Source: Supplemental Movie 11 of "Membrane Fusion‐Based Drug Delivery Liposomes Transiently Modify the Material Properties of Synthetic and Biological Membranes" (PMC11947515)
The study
The authors add positively charged liposomes to giant lipid vesicles and to living human embryonic kidney (HEK) cells, and test how charge, helper lipids and serum proteins affect the interaction, cargo delivery and the state of the membranes.

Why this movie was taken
It is part of the tests of protein coating. HEK cells receive liposomes (MVL5:DOPE:DOPC 5:50:45, 500 µM lipid; MVL5 is a multivalent cationic lipid) pre-incubated in 10x diluted serum. Cyan: Atto647-DOPE, a lipid dye in the liposome membrane. Red: sulforhodamine B (SRB, 10 µM), a water-soluble dye added to the outside medium as a marker of membrane leakage. Cyan and red together look white. Single-panel confocal time-lapse, 60 frames, about 0.5 min apart, printed clock 0.0 to 29.5 min. No scale bar.

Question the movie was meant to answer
Where do the serum-treated liposomes and the medium dye go, relative to the cells, over half an hour?

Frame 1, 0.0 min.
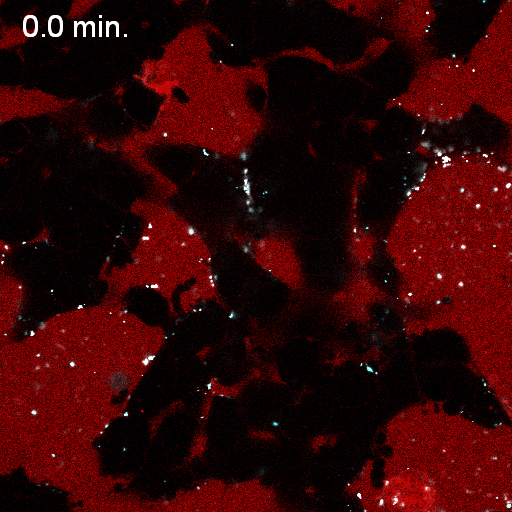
HEK cells here sit as an adherent, loosely joined layer, each enclosed by a plasma membrane whose negatively charged lipids and surface glycans attract cationic particles. MVL5 gives the liposomes a strong positive charge, and DOPE favours the membrane rearrangements needed for fusion. Serum proteins, many of them anionic, probably coat the liposomes, masking charge and holding the two bilayers apart. The test is what contact then leads to. Fusion should spread Atto647-DOPE along the plasma membrane, docking or endocytosis should keep it in spots, and membrane damage should let SRB into the cytoplasm.

At the start, most cells have intact membranes: their interiors exclude SRB, which fills the medium and the narrow clefts between neighbours. The liposomes are discrete particles or small clusters, some suspended in the medium, many already lodged on exposed cell edges and in a row along one cell-cell contact. No cell shows a continuous lipid-dye rim, so extensive fusion is not evident. Several particles carry both signals even where surrounding SRB is low, perhaps because anionic SRB adsorbs to them. One SRB-rich, particle-studded body near the lower edge may be a cell or remnant that was already permeable, since it is stained from the outset.

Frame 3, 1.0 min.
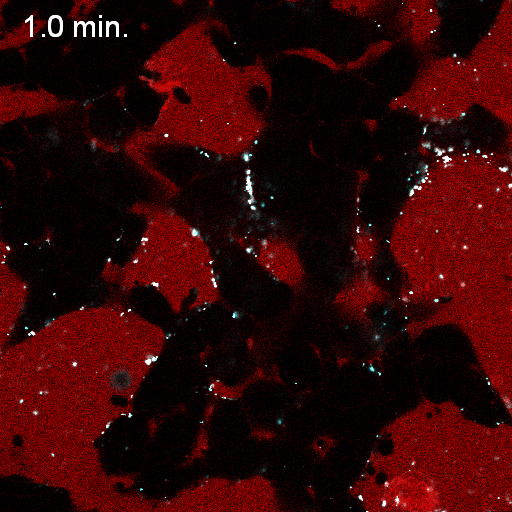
The cells keep gathering liposomes at their surfaces while their membranes remain tight to SRB: no further cell fills with it during this minute. Particles persist on the exposed edges and become more prominent along the cell-cell contact, where new arrivals or a slight focus shift could account for the gain. The lipid dye stays punctate there, so docking still explains the pattern better than widespread fusion, although fusion of single particles would be hard to detect.

A spherical body in the medium is an exception: Atto647-DOPE outlines it faintly and evenly, and it excludes SRB. Its lumen opens and then narrows, as if the sphere bobs through the focal plane. It may be a detached cell bleb that took up liposome lipid, or a giant liposome. Nearby, a finger-like, SRB-excluding protrusion shortens and changes shape, suggesting active cell-surface remodelling or blebbing; it was already present at the start, so its cause is unclear.

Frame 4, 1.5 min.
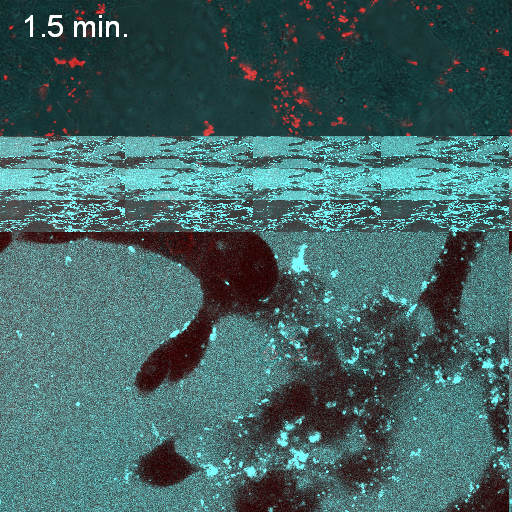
Nothing can be concluded about these HEK cells at this time point, because the frame is a corrupted composite, with repeated strips between pieces of what look like other fields and a transmitted-light image. None of the cells, clefts or the liposome-lined contact seen half a minute earlier can be matched here. Living cells could not rearrange this way in 30 seconds, and the medium-like signal now appears in the channel assigned to Atto647-DOPE, so the channel identities cannot be trusted either.

The apparent flood of lipid dye is therefore not evidence of fusion, and the loss of the SRB-filled medium is not evidence of uptake or leakage. The lower piece does contain cell-like bodies that exclude a surrounding dye, with particles near their edges, but it cannot be assigned to this experiment. The earlier reading, docked liposomes on mostly SRB-tight cells, is neither strengthened nor weakened.

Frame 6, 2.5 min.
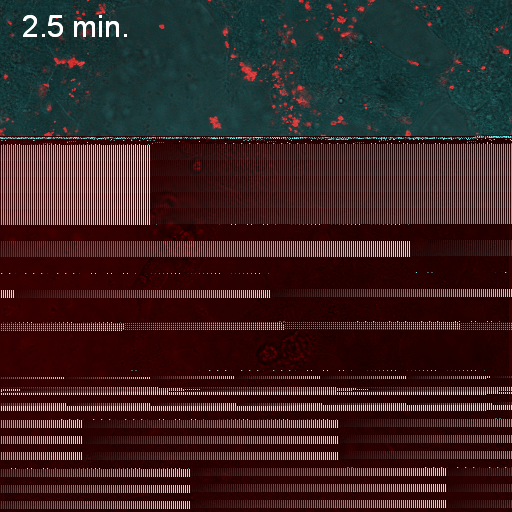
The HEK cells' response still cannot be read, because the data remain corrupted. The piece with dye-excluding cell bodies barely changed up to 2.0 min, then gave way to digital stripes over a faint transmitted-light image. Its disappearance says nothing about cell loss or leakage.

The upper strip is more coherent than the earlier note allowed: it keeps the same scene for the whole minute, so it probably comes from a real time-lapse, though of unknown origin and with uncertain dye identity. In it, most particle clusters hold their places on or beside textured, cell-like areas, as expected if they are bound to cell surfaces or already internalised. One cluster over a smoother, probably cell-free area shifts and changes outline, so it may be loosely tethered or drifting in the medium. No continuous membrane rim appears, but this strip cannot be used to judge fusion or SRB entry in the original cells.

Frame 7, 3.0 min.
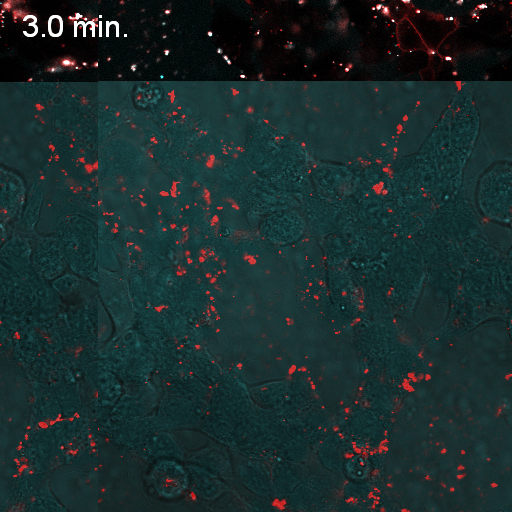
The HEK cells' response over this half-minute still cannot be followed, because the pieced-together image now shows different fields and no cell can be tracked from 2.5 min. The larger piece, of unknown origin, does show whole cells: spread, granular cells with smooth gaps between them, and a few rounded cells that could be dividing, detaching or dying. Particle clusters line several cell margins and crowd beside one rounded cell, suggesting adhesion, while others lie over the gaps. None feeds a continuous membrane rim, but without depth information bound and internalised particles look alike.

This piece cannot report SRB leakage either: its even background carries cell texture and edge contrast, so it is probably transmitted light rather than a dye in the medium.

In the dark strip, many particles carry both signals, and thin branching lines carry mainly the signal assigned to SRB. These could be dye-filled clefts or stained membranes. The surrounding medium lacks the strong SRB seen earlier, so this strip probably belongs to another field or experiment.

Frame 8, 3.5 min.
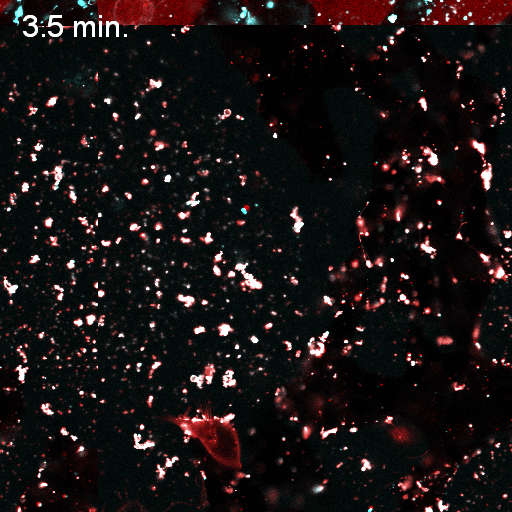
The original HEK cells still cannot be followed, because the main piece is again a different field. A thin strip does recover the expected pattern, with SRB filling the medium, dark cell interiors and lipid-dye particles over the cells. It suggests that some cells still exclude SRB, but it cannot be matched securely to the first field.

In the unrelated piece, most cells stay dark against a faintly labelled medium, so they probably exclude its dye. Clusters crowd cell margins and also lie over cell-free areas, consistent with aggregates stuck to both cells and substrate. One cell differs: a diffuse signal fills its body, strengthens at the rim and reaches into fine, filopodium- or retraction-fibre-like processes, with particles along its edge. Such outlining suggests lipid dye in its plasma membrane, by fusion or lipid transfer, though a damaged cell taking up dye is possible. If channel identities are swapped here, this signal is not SRB; the branching lines at 3.0 min were then more likely stained membranes than dye-filled clefts.

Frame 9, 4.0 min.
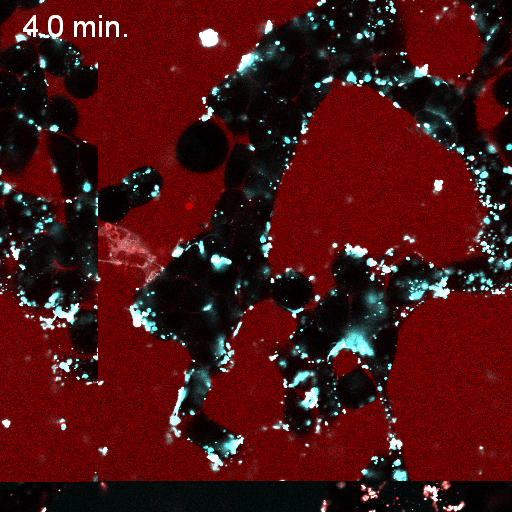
The HEK cells of the original field still cannot be followed: this is another misplaced image, with a cut-off strip along one edge and a second scene along another. Its cells match neither the first minute nor 3.5 min, and nothing ties them to this serum experiment, so they can only be compared with it cautiously.

Most of these cells keep SRB out, with dark interiors beside SRB-filled medium and SRB following only thin clefts between neighbours. Particles crowd exposed cell edges far more than the open medium, as expected of liposomes that bind cells. Those at the medium side carry both signals, whereas many over cell bodies show mainly the lipid dye, either because they are internalised or because they sit where SRB cannot reach. Faint rims around a few cells could mean limited lipid transfer; the diffuse patches beside large aggregates may be out-of-focus dye.

One body is filled with SRB in a netted, vesicle-like pattern, probably a dead cell whose inner membranes took up dye. A smooth, SRB-excluding sphere carries almost no particles and may be a large bleb with little to bind them.

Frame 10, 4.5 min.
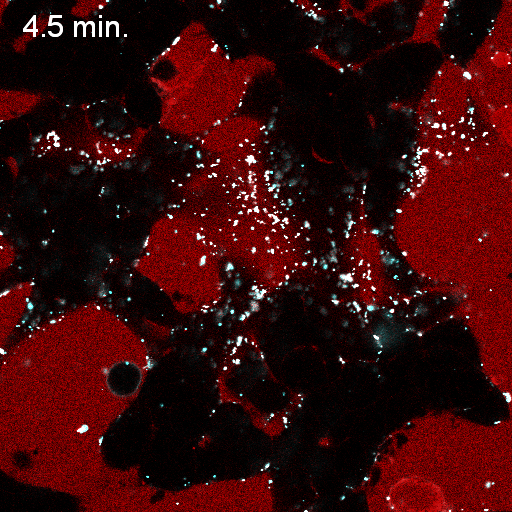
The HEK cells of the first field are back, and most still have membranes tight to SRB, with dark interiors against dye-filled medium. The same medium pockets, the lipid-rimmed sphere and the SRB-rich body near the lower edge lie where they were in the first minute, so the cells kept their places through the unreadable interval.

The optical section has changed, however. The contact that liposomes lined at 1.0 min now lies in a central zone of intermediate SRB, scattered with liposomes. That zone is probably the sloping upper surface of the cells, sharing the section with medium and showing its liposomes face-on; blurred particles alongside fit a slope, though a partly leaky cell is possible. More liposomes are in view than at 1.0 min, but with a different depth this cannot be read as a rate of binding. No intact cell shows a continuous lipid-dye rim, so binding outweighs detectable fusion.

The sphere beside a cell excludes SRB yet has an even Atto647-DOPE rim, fitting a bleb that gained liposome lipid or a giant liposome. The SRB-filled body's brighter rim suggests a permeable cell or remnant.

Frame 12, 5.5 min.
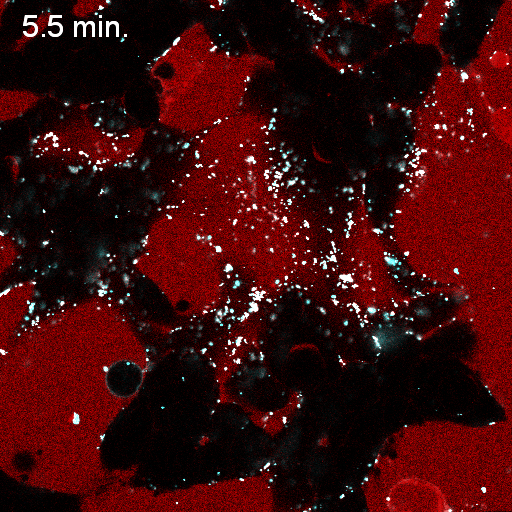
The HEK cells keep their membranes tight to SRB over this minute, although more SRB appears in the central zone. There SRB rises towards the medium level and spreads outward until its border with the open medium almost disappears. Meanwhile, liposomes in the middle of the zone fade, and blurred ones on the adjoining dark cell sharpen. This is what a sloping cell surface would give if the optical section now cuts it slightly higher, through focus drift or local flattening of the cell. Leakage would not explain the shift in which liposomes are sharp, so the partly leaky cell suggested at 4.5 min is now less likely.

Most liposomes on cell margins keep their places, so they are firmly bound, whereas aggregates in the medium come and go as they drift. Brighter Atto647-DOPE spots over cells may partly reflect focus, and no intact cell gains a continuous lipid rim. The lipid-rimmed sphere still excludes SRB, so its membrane remains sealed.

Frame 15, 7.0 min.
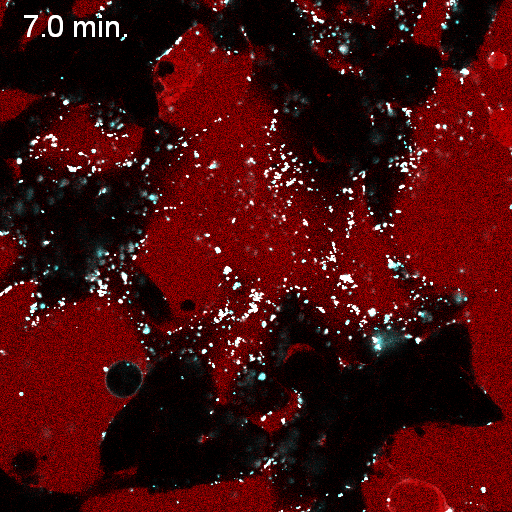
The HEK cells still keep SRB out of most interiors, while the bound liposomes keep their places. SRB continues to rise gradually around the central zone, whose edge with the medium to its right partly disappears as a narrow cell extension there shortens in the optical section. Along the zone's upper flank, blurred particles that showed mainly Atto647-DOPE become sharp and carry both signals. This supports a sloping cell surface brought into view by a small focus drift or by the cell flattening. It also means lipid-dye-only particles over cells need not be internalised, since some evidently sit on the surface, above or below the section.

No intact cell gains a continuous lipid-dye rim, so stable docking still dominates over detectable fusion. The lipid-rimmed sphere remains sealed. In the upper pocket, a patch beside small SRB-excluding vesicles was already brighter than the medium in the first minute and now widens in the section. It is perhaps a permeable bleb or remnant binding SRB, present before most liposomes were in view rather than newly leaky.

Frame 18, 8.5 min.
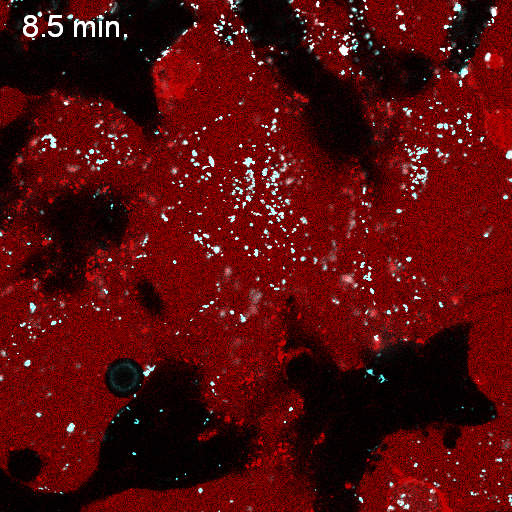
The HEK cells change little up to 8.0 min: SRB stays out, bound liposomes keep their places, and SRB-excluding vesicles, perhaps blebs, change size and position along the lower-right cell's margin, one growing into a round lobe.

By 8.5 min SRB seems to flood several cell areas, but an abrupt shift in sampled depth explains this better than leakage, since large cell bodies remain dark. The left cell shrinks to a soft-edged dark core, as a section through its upper slope would.

The two dyes now report different depths. The SRB view lies above the 8.0 min section, carrying the slow rise further. The Atto647-DOPE view lies lower: central liposomes that had faded as the section rose are sharp again, the sphere's lipid ring has shrunk inside its SRB-excluding disc as a cut nearer its lower pole would, and new lipid spots appear in the lower medium pockets. Many particle-like SRB spots therefore lack lipid dye without any release or fusion. A mainly Atto647-DOPE string over the lower-right cell, present in the first minute, also returns. Some leakage could still be hidden.

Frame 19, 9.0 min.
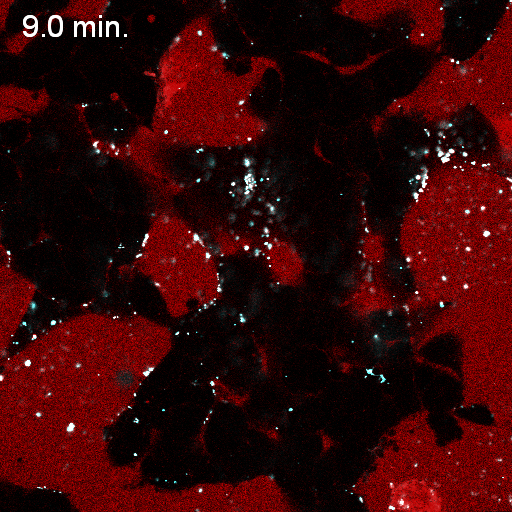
The HEK cells turn out to be still sealed. Broad dark, SRB-excluding bodies now occupy most of the area that looked flooded at 8.5 min, with SRB confined to medium pockets and thin clefts between neighbours. Dye that had leaked in could hardly clear from several cells in 30 seconds, so the 8.5 min "flood" was almost certainly medium above the cells, and hidden widespread leakage is now unlikely.

The section probably lies nearer the substrate again, where the cells spread and pack together, since the pockets and clefts closely resemble those of the first minute. Compared with that minute, more liposomes are in view, so some binding during the first nine minutes is likely, although the depth match is not exact. The lipid-rimmed sphere leaves only a faint blur with SRB in its place, as if it now lies outside the section. The central liposomes keep their positions but many blur over cell bodies, so they probably sit on upper cell surfaces. Other liposomes bead the margins facing SRB pockets without merging into a continuous rim, so binding still exceeds detectable fusion. The SRB-rich body near the lower edge stays strongly stained, consistent with a permeable cell or remnant.

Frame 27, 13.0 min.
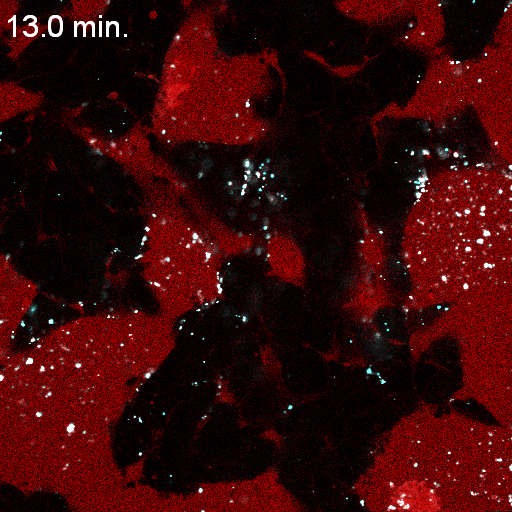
Serum-treated liposomes now crowd the cell-free substrate as well as the cells. Small particles carrying both signals multiply in several SRB-filled pockets, mostly after 11.0 min, while the larger ones keep their places for minutes, as adsorbed rather than floating particles would. Because this happens in separate pockets together and the sphere's last blur vanishes, the section probably drifted closer to the glass; continued settling may add to it. This supports the near-substrate reading at 9.0 min, and means the gain need not reflect new binding to cells.

The HEK cells still exclude SRB. Medium widens the diagonal gap above the central pocket and opens a passage from that pocket to the lower-left medium, while a lobe of the lower-right cell disappears. Retraction of cell edges or the depth change could explain this. The central liposomes loosen into smaller spots but stay local, some showing mainly Atto647-DOPE, which could reflect rearrangement or early uptake. No continuous lipid-dye rim appears.

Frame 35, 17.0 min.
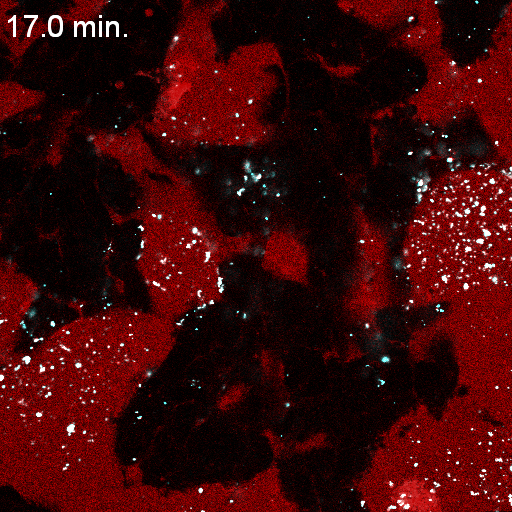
The HEK cells remain sealed to SRB while more of the liposomes lying on cell-free surface come into view. Small particles carrying both dyes increase in separate pockets by similar proportions, and most brighten together, largely between 13.0 and 14.5 min, while larger ones hold position. Independent settling would not be so synchronised, so most of this gain is probably a further small lowering of the section onto particles already stuck to the glass. A minority appear abruptly and may be true arrivals.

The lipid-rimmed, SRB-excluding sphere returns at 15.0 to 15.5 min and fades again by 16.5 min, so it is still sealed and still moving vertically beside the cell. At 16.0 min a compact, lipid-dye-rich spot appears over the lower-right cell and stays.

Cell margins seem to draw apart: the diagonal gap widens, and SRB opens patches within the lower cell group. Their confined shapes fit widening clefts or spaces beneath cells, from retraction or a lower section, rather than cytoplasmic leakage. A small SRB-filled circle sharpens in an upper-left cell, either a fluid-filled vacuole or a cross-cut cleft.

The central liposomes, many mainly Atto647-DOPE, regroup without forming a continuous rim, so clustering or uptake remains likelier than extensive fusion.

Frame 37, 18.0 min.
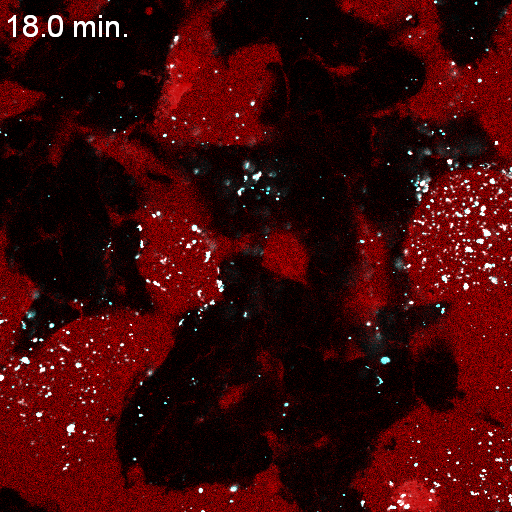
The HEK cells stay sealed to SRB while their edges and contacts keep reshaping. By 18.0 min, medium newly reaches along the outer left flank of the left-hand cell group, whereas SRB patches within the lower group shrink or fade and the diagonal gap narrows slightly at its upper end. These opposing changes suggest local cell-edge movement rather than steady general retraction, so the widening noted at 17.0 min is not progressive everywhere; a slight focus or tilt change could contribute. The narrowing patches also fit extracellular clefts better than dye accumulating in cytoplasm. The lobe on the lower-right cell loses its pointed tip and rounds up, perhaps through protrusion retraction or blebbing.

Most liposomes hold their places, and one bright aggregate lodges beneath the lower group by 17.5 min and stays. The central particles remain clustered. The short, bent string of mainly Atto647-DOPE over the lower-right cell, visible in this place since the first minute, only lengthens and bends a little beside the compact spot that joined it. Such persistence suggests an anchored chain of particles or a lipid-dyed tubule rather than something newly formed. No continuous membrane rim forms.

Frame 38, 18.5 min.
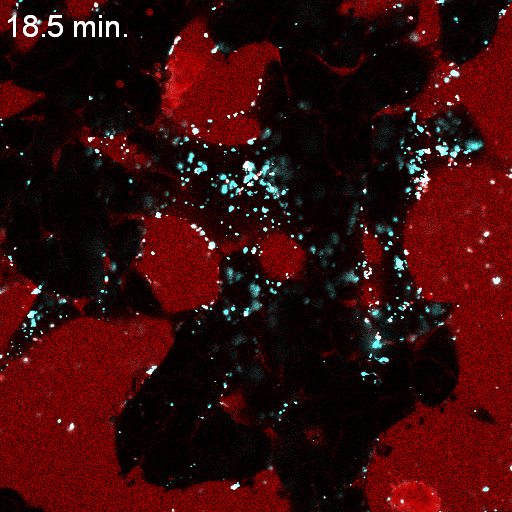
The HEK cells did not gather all these liposomes in 30 seconds: the section has jumped away from the glass, probably upward into the cell bodies. The dense particle carpets vanish from the right, lower-left and central pockets together, while liposomes appear across many cells. This confirms that the carpets were adsorbed to the substrate, and shows a large cell-associated population that the lower section missed.

Liposomes bead the cell margins facing medium, many carrying both signals, whereas those within SRB-poor cell areas show mainly Atto647-DOPE. Such particles could be endocytosed or pressed into tight cell contacts that little SRB reaches. Fuzzy patches among them are probably out-of-focus clusters, and no continuous lipid-dye rim forms.

Cell interiors still exclude SRB, so this heavy loading coexists with sealed membranes. The diagonal gap and the passage below the central pocket close at this level, so the widening noted at 13.0 and 17.0 min was probably mostly medium beneath overhanging cell edges, rather than retraction.

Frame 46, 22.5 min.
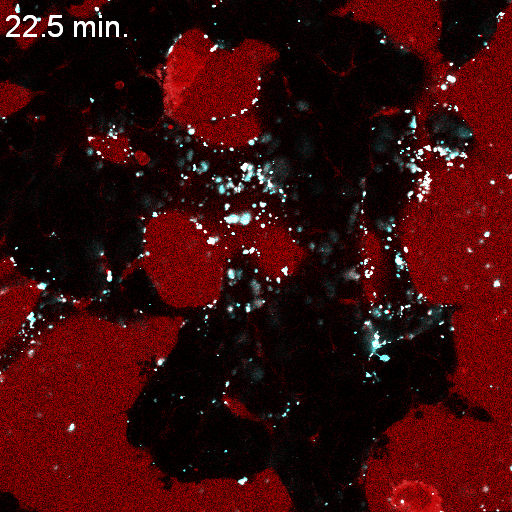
The HEK cells remain sealed to SRB while receiving liposomes from above. Beside the central pocket, a faint blur at 20.5–21.0 min becomes a sharp, bright, two-part aggregate by 21.5 min and stays put, as expected if it sank through the medium and stuck to an upper cell surface. A smaller one lodges at the edge of the neighbouring pocket by 22.5 min.

Many cell-associated liposomes that showed mainly Atto647-DOPE at 18.5 min carry both signals by 19.0 min. Such a rapid, field-wide switch points to the dyes briefly sampling different depths, so the 18.5 min lipid-dye-only pattern was weak evidence for endocytosis or shielding in contacts.

Cell edges keep remodelling, once abruptly: at the upper right a cell margin gives way to medium within about a minute, between 21.5 and 22.5 min, leaving lipid-dye spots along the new edge. The speed suggests detachment and retraction of a thin cell edge rather than slow spreading. The lower cell's left edge recedes beside SRB-excluding vesicles, perhaps blebs. A two-lobed SRB pocket at upper left rounds into one, either a vacuole or a cross-cut cleft. Diffuse lipid dye along the lower-right cell's upper margin could be limited membrane transfer or out-of-focus aggregates.

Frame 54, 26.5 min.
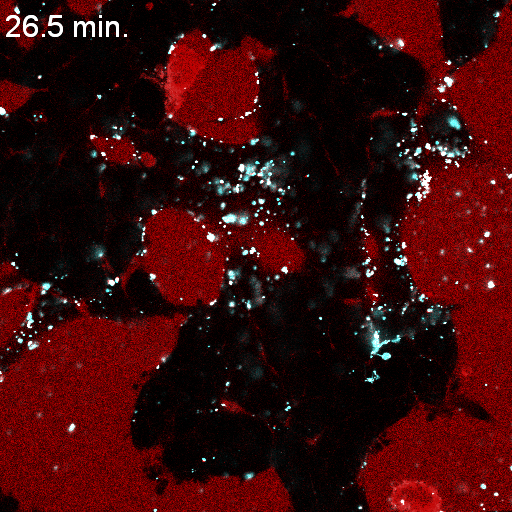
The HEK cells remain sealed to SRB after another four minutes of heavy liposome loading, so bound particles have not caused widespread leakage. Most particles on cell margins and in the central cluster keep their places, and no continuous lipid-dye rim forms.

Mainly Atto647-DOPE material over the lower-right cell develops a clearer side branch, while the diffuse signal along that cell's upper margin thins. This could be a lipid-dyed tubule or chained particles shifting into view; a fading smear argues against steady lipid transfer there. Over the rounded upper-right body, a faint lipid-dye patch near the edge becomes compact from about 23.5 min, then brightens and shifts inward. This is what uptake of an aggregate would look like, although an aggregate entering focus could do the same.

Cell edges move in opposing directions: the lower cell's lower-left margin recedes beside SRB-excluding vesicles, whereas cell material closes much of the upper pocket's right lobe and narrows the slit between the right-hand cells. The small SRB-filled circle beside the upper-left pocket joins it, fitting a cross-cut cleft better than a sealed vacuole, although slight focus drift may contribute.

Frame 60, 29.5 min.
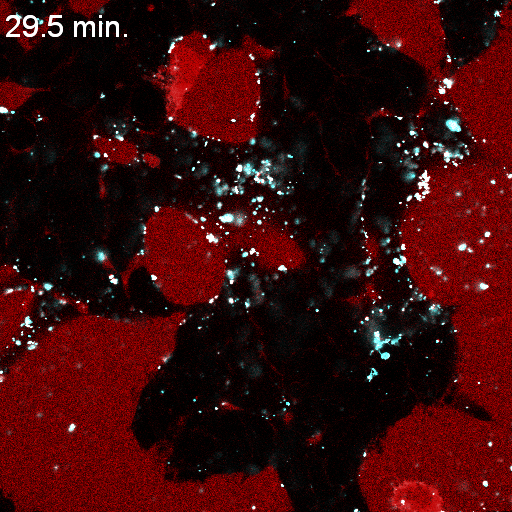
The HEK cells end the half-hour still sealed to SRB, with liposomes bound in large numbers but not spread into a continuous lipid-dye rim. The serum coat therefore permits binding, while extensive fusion and widespread leakage are not seen.

Uptake of some particles is now probable. Within the dark interior of the lower cells, small spots keep shifting or vanishing between frames while aggregates at the margins stay. Several carry both dyes, and in some the dyes lie side by side, as a spot moving between the two scans would appear. Endosomes holding liposome lipid and co-captured SRB would behave this way, although mobile particles on the cell surface could too. The compact lipid-dye spot over the rounded upper-right body also keeps brightening.

Cell edges stay active. SRB-excluding vesicles beside the lower-left margin change from frame to frame and shrink to small remnants, as expected of short-lived blebs or ruffles; those beside the lower-right cell also shrink. The small SRB-filled circle separates again from the upper-left pocket, so its joining at 26.5 min was reversible, as a cleft crossing the section would be.

The branched Atto647-DOPE structure keeps its overall shape and place, with only its side branch reshaping. It is probably an anchored aggregate or lipid-dyed membrane.

